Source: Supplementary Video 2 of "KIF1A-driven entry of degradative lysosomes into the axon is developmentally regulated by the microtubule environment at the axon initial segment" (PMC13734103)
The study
The authors change the level of KIF1A in cultured rat hippocampal neurons, before and after the axon initial segment (AIS) has formed, and follow lysosomal vesicles in dendrites and axons.

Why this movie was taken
It shows the AIS of living mature neurons (day in vitro 7, DIV7), transfected a day earlier; a companion video shows the proximal axon at DIV3. Top panel: control neuron expressing mNeonGreen alone (mNG). Bottom panel: neuron expressing mNeonGreen-tagged KIF1A (mNG-KIF1A). Green is mNG or mNG-KIF1A; magenta is SiR-Lysosome (SiR-Lys), a dye reporting active cathepsin D, a lysosomal protease; overlap looks white. The AIS was identified with a neurofascin label, not among the colours listed for this video. Arrowheads added by the authors mark chosen examples: white for SiR-Lys vesicles, green for mNG-KIF1A puncta. Spinning-disk microscopy, 60× objective, about 0.15 s per frame, clock 0 to 29.85 s. No scale bar; which end faces the cell body is not stated.

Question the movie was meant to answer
How do SiR-Lys vesicles and mNG-KIF1A puncta move through the AIS, do they move together, and does expressing mNG-KIF1A make a difference?

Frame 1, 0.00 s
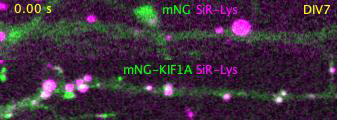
The axon initial segment is the stretch of axon next to the cell body, where an ankyrin-G and actin-spectrin scaffold surrounds bundled microtubules and, in other work, filters which vesicles enter the axon. These microtubules point plus-end outward (PMC6839619), so kinesins such as KIF1A carry cargo away from the soma and dynein brings it back. By the authors' legend, anterograde here runs away from the lysosome cluster of the mNG-KIF1A axon, so the cluster end faces the soma; in the control it runs from the side branch toward the very large lysosome. BORC and Arl8 couple lysosomes to KIF1A and to kinesin-1, which seems particularly important in axons (PMC7478246). The experiment asks whether extra KIF1A changes how cathepsin D-active vesicles, reported by SiR-Lys, cross this region, and whether motor and vesicle travel together.

In the control, soluble mNG fills the axon diffusely, with few SiR-Lys vesicles on or beside it. One very large, probably degradative lysosome is centred beyond the shaft's edge and, like others, may belong to an untransfected neighbour. In the other neuron, mNG-KIF1A is partly concentrated into puncta, and many overlap SiR-Lys along the shaft. This suggests the motor sits on these organelles, although crowded vesicles could merely be adjacent. Some KIF1A puncta lack SiR-Lys, perhaps being other cargoes, such as dense-core or synaptic vesicle precursors. Vesicles look more numerous here, but one frame of one axon each shows neither movement nor an effect of KIF1A.

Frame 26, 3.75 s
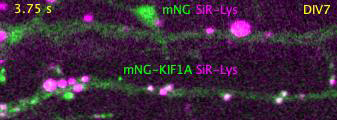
Both axons carry vesicles actively, but only a minority of the SiR-Lys organelles run. In the control, a small vesicle travels anterogradely along the shaft, overtakes a neighbour that creeps the opposite way, is hidden against the very large lysosome and, probably the same one, emerges on its far side within 3.75 s, slowing only modestly. Such a sustained run implies a kinesin on a microtubule. Because the big organelle lies mostly beside the shaft, it may not obstruct the track at all.

In the mNG-KIF1A axon, a KIF1A punctum without obvious SiR-Lys runs anterogradely from near a parked lysosome, past the stationary KIF1A-positive pair and a faint double-labelled vesicle moving the other way, to the far end within about 3.3 s. This is what KIF1A pulling another cargo would look like. Near the cluster, a double-labelled vesicle leaves the largest lysosome and moves steadily toward the soma side, SiR-Lys and KIF1A together. The motor therefore probably rides on that organelle, but as a passenger, since retrograde movement implies dynein. The remaining cluster shuffles, and several KIF1A-positive vesicles stay put, so bound KIF1A alone does not ensure movement; inactive motors, tethering or opposing dynein could hold them.

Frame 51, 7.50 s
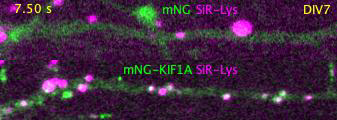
Vesicles travel both ways along both axons, so kinesin and dynein are probably both working on SiR-Lys organelles here, and neither axon is a one-way street. In the control, the vesicle beyond the very large lysosome runs out of view anterogradely, while the brighter one on its near side moves retrogradely at roughly a third of that speed, without stopping. A third, faint vesicle that had been moving toward the soma reverses and runs back toward the side branch, so a switch of direction needs no added KIF1A.

In the mNG-KIF1A axon, one SiR-Lys vesicle of the close pair slides past its KIF1A-rich partner, then reverses and returns. They are therefore separate organelles, and the reversal fits opposing motors taking turns on one vesicle. A faint, apparently double-labelled vesicle passes retrogradely through a stationary KIF1A-positive pair, while another advances anterogradely toward the cluster from the soma side. KIF1A thus accompanies movement in both directions and is probably a passenger on the retrograde vesicle. A SiR-Lys vesicle with little KIF1A also enters from a side process, or one crossing the axon, and heads the retrograde way.

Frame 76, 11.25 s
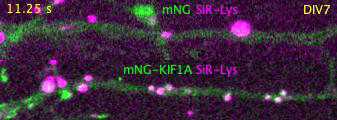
SiR-Lys traffic passing along the mNG-KIF1A axon beyond the cluster now runs mostly retrogradely, past parked vesicles that do not join it. The faint double-labelled vesicle that had crossed the KIF1A-positive pair keeps going, passes the next stationary SiR-Lys vesicle and slows near the close trio. SiR-Lys and KIF1A stay together over this long run, so the association is probably physical rather than a chance overlap, although dynein is probably the motor pulling.

Two more SiR-Lys vesicles, one from the side process, follow toward the pair. They merge optically with it, and one vesicle emerges on the soma side about two seconds later; which one is unclear. On the soma side of the cluster, the vesicle that had been approaching turns back and leaves view.

In the control, the slow retrograde vesicle decelerates almost to a halt where another mNG-filled process branches from, or merely crosses, the axon; I call this the side branch. A faint vesicle runs anterogradely toward it and stalls well before reaching it. Perhaps local microtubule or actin organisation favours pausing. Stop-and-go transport therefore occurs without added KIF1A.

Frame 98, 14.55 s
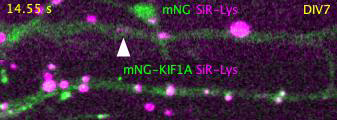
In the control axon, a stalled organelle restarts without added KIF1A: the faint SiR-Lys vesicle stays nearly still for over a second, then accelerates anterogradely past a parked neighbour toward the side branch. A sharp switch from pause to run fits re-engagement of motors or release from a tether.

In the mNG-KIF1A axon, the vesicle that emerged from the KIF1A-positive pair continues retrogradely toward the lysosome cluster. It slows sharply while passing a parked vesicle, then speeds up again, so a neighbour may hinder transport without blocking it. The trio reorganises: one member moves off toward the cluster, while the bright SiR-Lys vesicle slides against its KIF1A-rich partner. The faint double-labelled arrival crosses these two, emerges on their soma side and catches up with the departed member, overlapping it. Overlap here is passage, not fusion.

A KIF1A punctum without obvious SiR-Lys runs anterogradely from the cluster for about two seconds and is then lost among the vesicles. It may mark another cargo, although a SiR-Lys vesicle keeps pace beside it before diverging off the axon, perhaps in a neighbouring process.

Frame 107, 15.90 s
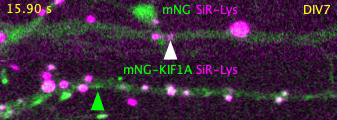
Oppositely directed vesicles share the control axon without obstructing each other. The faint SiR-Lys vesicle runs anterogradely through the side branch, and the slow vesicle that had halted there resumes its original, retrograde course as the other passes. The branch is therefore a pause site rather than a trap, and the halted organelle probably kept its motor bias.

In the mNG-KIF1A axon, the faint double-labelled vesicle separates from the trio member it had caught up with and continues retrogradely toward the lysosome cluster, while that brighter vesicle shifts slightly the other way and parks, so this was crowding, not fusion. Behind them, the small SiR-Lys vesicle runs fast, then slows sharply on nearing the parked, KIF1A-positive lysosome, again suggesting local hindrance.

The authors now mark a faint KIF1A punctum without clear SiR-Lys beside the cluster; its motion cannot yet be judged. Off this axon, SiR-Lys vesicles without detectable KIF1A move in opposite directions, probably in untransfected processes, so lysosomes there do not need the expressed motor to move.

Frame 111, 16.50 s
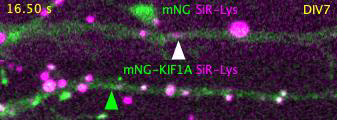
A KIF1A punctum without obvious SiR-Lys now seems to travel along the mNG-KIF1A axon, away from the lysosome cluster, the same direction as the earlier KIF1A-only puncta. It is barely brighter than the shaft, so following it depends partly on the authors' arrowhead. By their legend this direction is anterograde, as expected if KIF1A pulls it toward microtubule plus ends. It could be KIF1A on another cargo, such as a dense-core vesicle, or on a lysosome-related vesicle with too little active cathepsin D to label.

Just ahead, the faint double-labelled vesicle creeps retrogradely against it, so KIF1A-positive structures are again moving in opposite directions. The small SiR-Lys vesicle that slowed beside the parked lysosome has now stalled there, which fits local hindrance.

In the control, the two vesicles separate steadily. The one restarted from the branch now outpaces the faint vesicle heading toward the very large lysosome, so its earlier slowness was not a fixed property.

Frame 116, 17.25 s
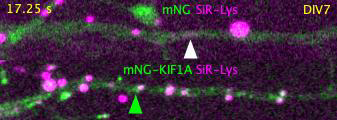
The KIF1A punctum without obvious SiR-Lys is now convincingly transported: it runs almost steadily anterogradely, roughly three times faster than the faint double-labelled vesicle creeping retrogradely. The two overlap briefly, then separate with SiR-Lys staying on the creeping vesicle, so the punctum is probably a separate carrier rather than KIF1A shed from that organelle. Such a sustained outward run fits active KIF1A on another cargo or a SiR-Lys-negative, lysosome-related vesicle, though another kinesin on the same carrier cannot be excluded. It now lies against the next double-labelled vesicle, which has crept slightly toward the cluster; contact between them cannot be resolved. The SiR-Lys vesicle stalled beside the parked lysosome barely moves.

In the control, the faint SiR-Lys vesicle nearly pauses beside a second faint one just past the branch, then advances again toward the very large lysosome and leaves that neighbour behind. The vesicle that restarted from the branch keeps its retrograde direction but slows, so its brief speed advantage has not lasted.

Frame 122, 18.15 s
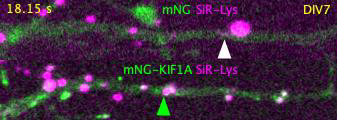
The KIF1A punctum without obvious SiR-Lys runs on almost steadily, leaves the first double-labelled vesicle behind and reaches the large parked lysosome. That vesicle shifts only slightly in the same direction and then stays put, so the punctum was passing it rather than delivering motor that launched it. This strengthens the case for a separate carrier, though the punctum is hard to see without the authors' arrowhead.

The small SiR-Lys vesicle that had stalled beside this lysosome restarts and slides the opposite way, closing against it. The pair then looks two-lobed and reshuffled, perhaps because the small vesicle is squeezing past and nudging its neighbour, but which lobe is which cannot be resolved. The stall was therefore temporary.

In the control, the faint SiR-Lys vesicle re-accelerates and nearly reaches the very large lysosome, travelling about as fast as the KIF1A punctum. Rapid runs thus need no added KIF1A. The vesicle restarted from the branch almost stops again.

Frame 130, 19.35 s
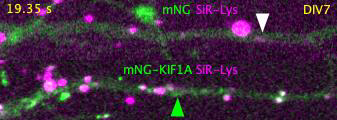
The faint SiR-Lys vesicle in the control passes the very large lysosome: it skirts the organelle's edge at roughly two-thirds of its approach speed, then re-accelerates and emerges on the far side, still heading anterogradely. This repeats the early passage. The big lysosome lies mostly beside the shaft, so the track may never have been blocked, and the modest slowing may owe little to it. A kinesin is implied by the direction, but which one is unknown.

In the mNG-KIF1A axon, the KIF1A punctum without obvious SiR-Lys clears the two-lobed pair, then nearly stops just beyond, so its carrier also pauses. Another, unmarked KIF1A punctum runs anterogradely onto the distant KIF1A-positive pair, so such carriers are not confined to the marked example. The two-lobed pair separates: a strongly SiR-Lys-positive body slides toward the cluster, while a fainter, KIF1A-positive vesicle barely shifts and was probably the parked one. Their separation argues against fusion.

The faint double-labelled vesicle, after hesitating, moves on toward the cluster, and another apparently double-labelled vesicle enters from the far end. SiR-Lys traffic here thus still favours the retrograde direction, opposite to the KIF1A-only puncta.

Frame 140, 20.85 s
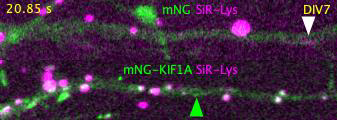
The control's SiR-Lys vesicle, now clear of the very large lysosome, runs steadily to the far end of the visible axon without pausing. Its slowing left no lasting effect: motor engagement persists or is quickly restored, with no added KIF1A required.

In the mNG-KIF1A axon, the marked KIF1A punctum resumes its anterograde course at less than half that vesicle's speed. Its near-stop was thus a pause rather than loss from the track, although the signal is so weak that accompanying SiR-Lys cannot be excluded. The unmarked punctum moves on from the distant KIF1A-positive pair, leaving it parked. The faint double-labelled vesicle reaches the outlying lysosome pair of the cluster, merges with it optically, emerges on the soma side and comes up to the next lysosome, so it passed rather than docked. The bright SiR-Lys vesicle behind creeps the same way.

On the soma side of the cluster, a SiR-Lys vesicle enters running anterogradely, then halts abruptly, and a double-labelled one appears behind. SiR-Lys traffic is therefore less one-sided than I suggested, and KIF1A travels on at least one outward lysosome. The vesicle from the opposite end is nearly stationary. Speed and direction still vary by organelle, and KIF1A labelling alone predicts neither.

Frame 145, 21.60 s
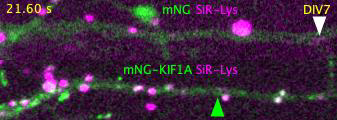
The KIF1A punctum without obvious SiR-Lys regains speed: after hesitating, it accelerates along the axon and arrives beside the next parked, double-labelled vesicle. The control vesicle instead slows sharply at the far end of the visible axon, so the punctum now travels roughly twice as fast, reversing the earlier ranking. Speed thus changes within a run, perhaps with the number of engaged motors or local crowding, and is no simple readout of added KIF1A. Both signals are faint, so the authors' arrowheads help in following them.

In the mNG-KIF1A axon, a small vesicle leaves the side of a bright SiR-Lys vesicle and, within about half a second, overlaps the KIF1A-rich one ahead, toward the cluster; fusion cannot be distinguished from crowding. The bright vesicle creeps after it. Beyond the cluster, the double-labelled vesicle runs into the halted SiR-Lys vesicle, merges optically and probably passes it, while the other shifts backward. Close encounters here need not block transport.

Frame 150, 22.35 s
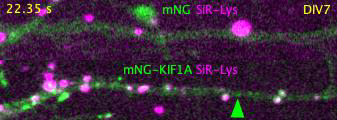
A bright control SiR-Lys vesicle reverses without added KIF1A. The vesicle that had restarted from the side branch and almost halted stays nearly still, then heads anterogradely back toward the branch. A faint vesicle beyond the branch runs the opposite way, toward it. This weakens my suggestion that the halted vesicle kept a fixed motor bias; opposing motors probably take turns on it. The faint leading vesicle speeds up again and leaves view, so its slowing was another pause.

In the mNG-KIF1A axon, the marked KIF1A punctum without obvious SiR-Lys slows alongside the parked, double-labelled vesicle, then moves on and leaves it in place. It thus probably rides a separate carrier, though it is still barely visible.

Toward the cluster, the overlapping pair splits: a KIF1A-positive vesicle moves on retrogradely, while a SiR-Lys one slips back against the bright vesicle, which is itself advancing. That overlap was therefore probably crowding rather than fusion. Ahead of them, a faint double-labelled vesicle runs faster in the same direction, nearly to the cluster. On the soma side of the cluster, the two merged vesicles separate in opposite directions, the outward one slowing near the cluster, supporting passage.

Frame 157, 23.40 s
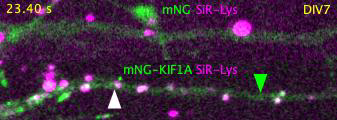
SiR-Lys vesicles now run head-on toward each other in the mNG-KIF1A axon. The KIF1A-positive vesicle that left the bright SiR-Lys vesicle creeps retrogradely toward the cluster for about half a second, then accelerates, keeping both labels. A faint vesicle that the authors mark as anterograde, at first with both SiR-Lys and KIF1A, appears close to where a faint retrograde vesicle had just arrived and runs outward until it overlaps the oncoming one. It could be that vesicle after a reversal, or another leaving the cluster; the signal is lost for a few tenths of a second in between. So far the overlap shows only an encounter, not fusion or a completed passage.

The marked KIF1A punctum without obvious SiR-Lys moves slowly away from the parked vesicle, and its arrowhead then advances by a large step toward the KIF1A-positive pair. More than one faint KIF1A feature lies there, so the apparent gain in speed may be a switch between them rather than stronger motor engagement. Ahead, a faint double-labelled vesicle creeps against it.

In the control, the reversed vesicle runs back to the side branch and slows there. A second slowing at this site supports a local influence on transport, independent of added KIF1A.

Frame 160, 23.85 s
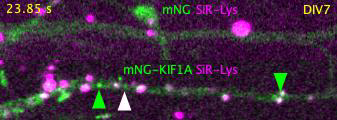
The two SiR-Lys vesicles that met head-on in the mNG-KIF1A axon complete a passage rather than fuse. A faint SiR-Lys spot emerges and runs on anterogradely along the shaft's edge, with KIF1A signal under the authors' mark following a little behind it, while the double-labelled vesicle keeps both labels but nearly stalls before edging toward the cluster. The encounter may have hindered one vesicle more than the other.

Behind them, another KIF1A punctum without obvious SiR-Lys emerges from a SiR-Lys vesicle near the cluster and runs anterogradely. That vesicle stays parked and loses most of its KIF1A-rich patch. At least part of that overlap was therefore a separable KIF1A structure, either a passing carrier or one leaving the vesicle, so overlap in a single frame can overstate motor binding.

The mark on the earlier punctum leaps to the KIF1A-positive pair, where no separate KIF1A signal can be told apart, so its speed on arrival is not measurable; the pair hardly moves. The KIF1A-only puncta followed so far have run anterogradely, as KIF1A pulling them would predict, although the authors' marks select that direction. In the control, the reversed vesicle has almost stopped at the side branch.

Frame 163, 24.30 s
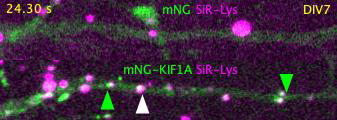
In the mNG-KIF1A axon, the faint anterograde SiR-Lys vesicle passes the bright SiR-Lys vesicle as a separate organelle. It skirts the bright vesicle's edge, then emerges beyond it, while the larger vesicle barely moves. The weak KIF1A signal under the authors' mark still trails it, by more than either travels in one frame, so a small delay between channels cannot explain the gap; two carriers on neighbouring tracks are likelier.

Nearer the cluster, the newer KIF1A punctum slows while the double-labelled vesicle, nearly still at first, picks up speed retrogradely toward it. They end in contact. Crowding at close range could account for the slowing; fusion or motor transfer is not shown.

The earlier punctum remains unresolvable at the KIF1A-positive pair. The control vesicle keeps creeping toward the side branch in its reversed direction, so it has slowed rather than become fixed.

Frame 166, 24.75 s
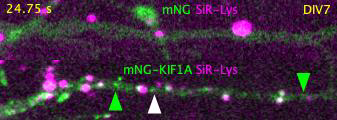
In the mNG-KIF1A axon, the KIF1A punctum and the double-labelled vesicle that met near the cluster pass each other. They overlap as one spot, then separate: the vesicle keeps both labels and accelerates retrogradely toward the cluster, while the punctum speeds up in its anterograde direction. No lasting fusion or wholesale loss of motor is apparent; they are probably separate carriers.

The mark on the earlier punctum moves past the KIF1A-positive pair, which stays put, and slows near the faint double-labelled vesicle beyond, but no KIF1A signal distinct from the shaft lies under it, so its passage rests on the arrowhead alone.

The faint SiR-Lys vesicle at the shaft's edge slows as it nears the next parked vesicle. The KIF1A signal under the authors' mark closes the distance but remains separate, as expected of an independent carrier.

In the control, the creeping vesicle accelerates into the side-branch junction in its reversed direction, so this slowdown was also temporary and needed no added KIF1A.

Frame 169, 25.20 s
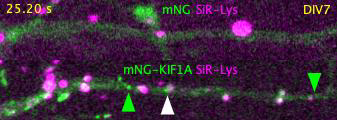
The double-labelled vesicle of the mNG-KIF1A axon runs into the lysosome cluster's outlying SiR-Lys pair and merges with it optically, KIF1A signal now lying over the lower member; docking, fusion and passage cannot yet be told apart. The newer KIF1A punctum moves anterogradely at a nearly steady speed and closes on the bright SiR-Lys vesicle. The mark on the earlier one passes the faint double-labelled vesicle, which hardly shifts, but no separate KIF1A signal is visible there to confirm the encounter.

The carrier the authors mark as a SiR-Lys vesicle reaches the next double-labelled vesicle. The distinct SiR-Lys spot has paused beside the shaft while the KIF1A signal under the arrowhead overtakes it. The marked carrier is therefore probably KIF1A-positive with only weak SiR-Lys of its own, and the brighter spot is another organelle.

In the control, the reversed vesicle nearly stalls again at the side branch, reinforcing this site's local influence without added KIF1A.

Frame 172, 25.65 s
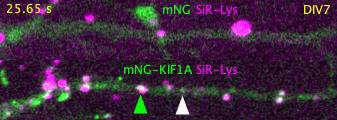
SiR-Lys and KIF1A carriers continue past one another in the mNG-KIF1A axon instead of joining permanently. The double-labelled vesicle that had merged with the outlying SiR-Lys pair emerges on the soma side and comes to lie beside the next lysosome, with KIF1A apparently still on it, which favours passage over docking or fusion. The authors' marked SiR-Lys carrier pulls clear of the parked double-labelled vesicle as a very faint, KIF1A-positive spot, while the distinct SiR-Lys spot stays behind.

The newer KIF1A punctum reaches the bright SiR-Lys vesicle without clear slowing and overlaps it, so motor recruitment and mere passing remain indistinguishable.

Further along, a faint KIF1A punctum without obvious SiR-Lys runs anterogradely from the distant KIF1A-positive pair. Ahead of it, the faint double-labelled vesicle reverses from retrograde to anterograde before this punctum reaches it. Opposing motors taking turns is thus likelier than a push, but cannot be proved. The control vesicle remains stalled at the side branch.

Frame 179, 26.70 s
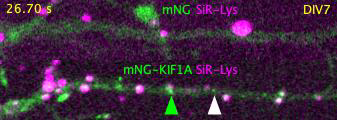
KIF1A separates from a bright SiR-Lys vesicle of the mNG-KIF1A axon rather than staying on it. The KIF1A punctum slides out of the overlap and runs nearly steadily in the anterograde direction, while the bright vesicle stays almost in place with less KIF1A signal. This favours passage over recruitment and shows again that overlap in one frame can overstate binding. The punctum now lies on the next double-labelled vesicle, where their interaction is unresolved.

Ahead, the very faint KIF1A-positive carrier that the authors mark as SiR-Lys runs the same way, slows, then speeds up to about the punctum's pace. The distinct SiR-Lys spot had only paused: it leaves the double-labelled vesicle and follows, narrowing the gap. Two carriers on similar tracks would fit.

At the far end, the faint double-labelled vesicle that had turned anterograde turns retrograde again as faint KIF1A puncta catch up with it, and KIF1A signal continues outward without it. It is a vesicle that switches direction, not one carried off by the passing motor.

In the control, the vesicle at the side branch creeps on in its reversed direction, far more slowly.

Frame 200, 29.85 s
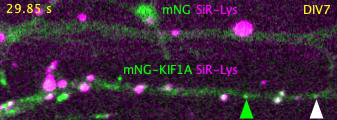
KIF1A-positive carriers keep running anterogradely past parked organelles in the mNG-KIF1A axon. The KIF1A punctum leaves the double-labelled vesicle, travels almost steadily, touches the next parked, double-labelled vesicle and emerges beyond it, again without launching it. The authors' marked SiR-Lys carrier moves the same way about 1.4 times faster, passing the KIF1A-positive pair and a faint SiR-Lys vesicle creeping retrogradely; its own SiR-Lys remains barely detectable.

The distinct SiR-Lys spot briefly overtakes this carrier, diverges off the shaft and turns back. It is therefore a separate organelle, probably in a neighbouring process.

On the soma side, a double-labelled vesicle runs retrogradely out of the cluster and off the visible axon, so KIF1A again rides on an organelle that dynein is probably pulling. In the control, the vesicle clears the side branch in a short anterograde burst, then nearly stalls.

KIF1A and SiR-Lys thus sometimes travel together, but one axon per condition cannot establish an effect of expressing KIF1A.

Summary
The AIS is a crowded microtubule corridor in which motors carry vesicles past parked ones. By the authors' legend, anterograde runs away from the lysosome cluster. Most cathepsin D-active (SiR-Lys) vesicles stayed parked, and a minority ran, paused or reversed, probably through opposing kinesin and dynein.

In the control, small vesicles passed the very large lysosome anterogradely by 3.75 s and again at about 19 s, slowing modestly; it lies mostly beside the shaft. A faint vesicle reversed at about 4.4 s. A brighter one halted at the side branch, restarted retrogradely (15.90 s), reversed (22.35 s), slowed there again (23.40 to 26.70 s) and cleared it by 29.85 s.

In the mNG-KIF1A axon, KIF1A puncta without obvious SiR-Lys ran anterogradely from the start (0 to 3.3 s), unmarked ones included. The best-resolved emerged at 23.85 s and passed several SiR-Lys vesicles by 29.85 s. Double-labelled vesicles moved both ways, but beyond the cluster SiR-Lys runs were mostly retrograde. Resolved encounters mostly ended in separation, so they were crowding or passage rather than stable fusion.

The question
The movie answers partly. It clearly shows that SiR-Lys vesicles cross the AIS in both directions, with or without mNG-KIF1A. Co-movement occurs but is not obligatory: vesicles travel with both signals (3.75, 11.25, 23.40 to 25.65 s), whereas KIF1A puncta travel without obvious SiR-Lys (0 to 3.3, 23.85 to 29.85 s) and slide out of overlap (23.85, 26.70 s). The first marked punctum is not resolvable after about 23 s, and the last marked SiR-Lys carrier has barely detectable SiR-Lys.

It does not show whether expressing mNG-KIF1A makes a difference. There is one axon per condition, and the KIF1A axon was busier from the start. In companion DIV7 videos SiR-Lys direction varies between axons: mainly anterograde in another mNG control, and mainly anterograde in one but retrograde in another KIF1A axon.

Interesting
First, KIF1A away from SiR-Lys moved mainly outward (about 1.4 times more moving signal outward than inward; soluble mNG was even), whereas SiR-Lys in the same axon moved mainly inward, often carrying KIF1A. The marks select anterograde examples, but unmarked puncta show the same bias. KIF1A may drive a separate carrier, such as dense-core vesicles or lysosome-related vesicles low in cathepsin D, and ride passively on retrograde lysosomes. In sympathetic neurons, KIF1A likewise accompanies BACE1 cargo both ways (PMC5132087). Confidence is good for direction and low for identity. Test: image mNG-KIF1A with NPY, synaptophysin or LAMP1, with and without dynein inhibition.

Second, KIF1A-rich organelles, notably the pair far from the cluster, stayed parked for 30 s while KIF1A puncta ran past. Bound KIF1A may be autoinhibited, opposed by dynein or held by a tether. I am confident they were parked, not why. Test: constitutively active KIF1A, dynein inhibition or actin depolymerisation, with FRAP of mNG-KIF1A.

Third, a control vesicle slowed repeatedly at the side branch, which may be a crossing process, perhaps because of local microtubule or actin organisation. Confidence is low, from one site. Test: map pauses in many axons against EB3 comets and actin.

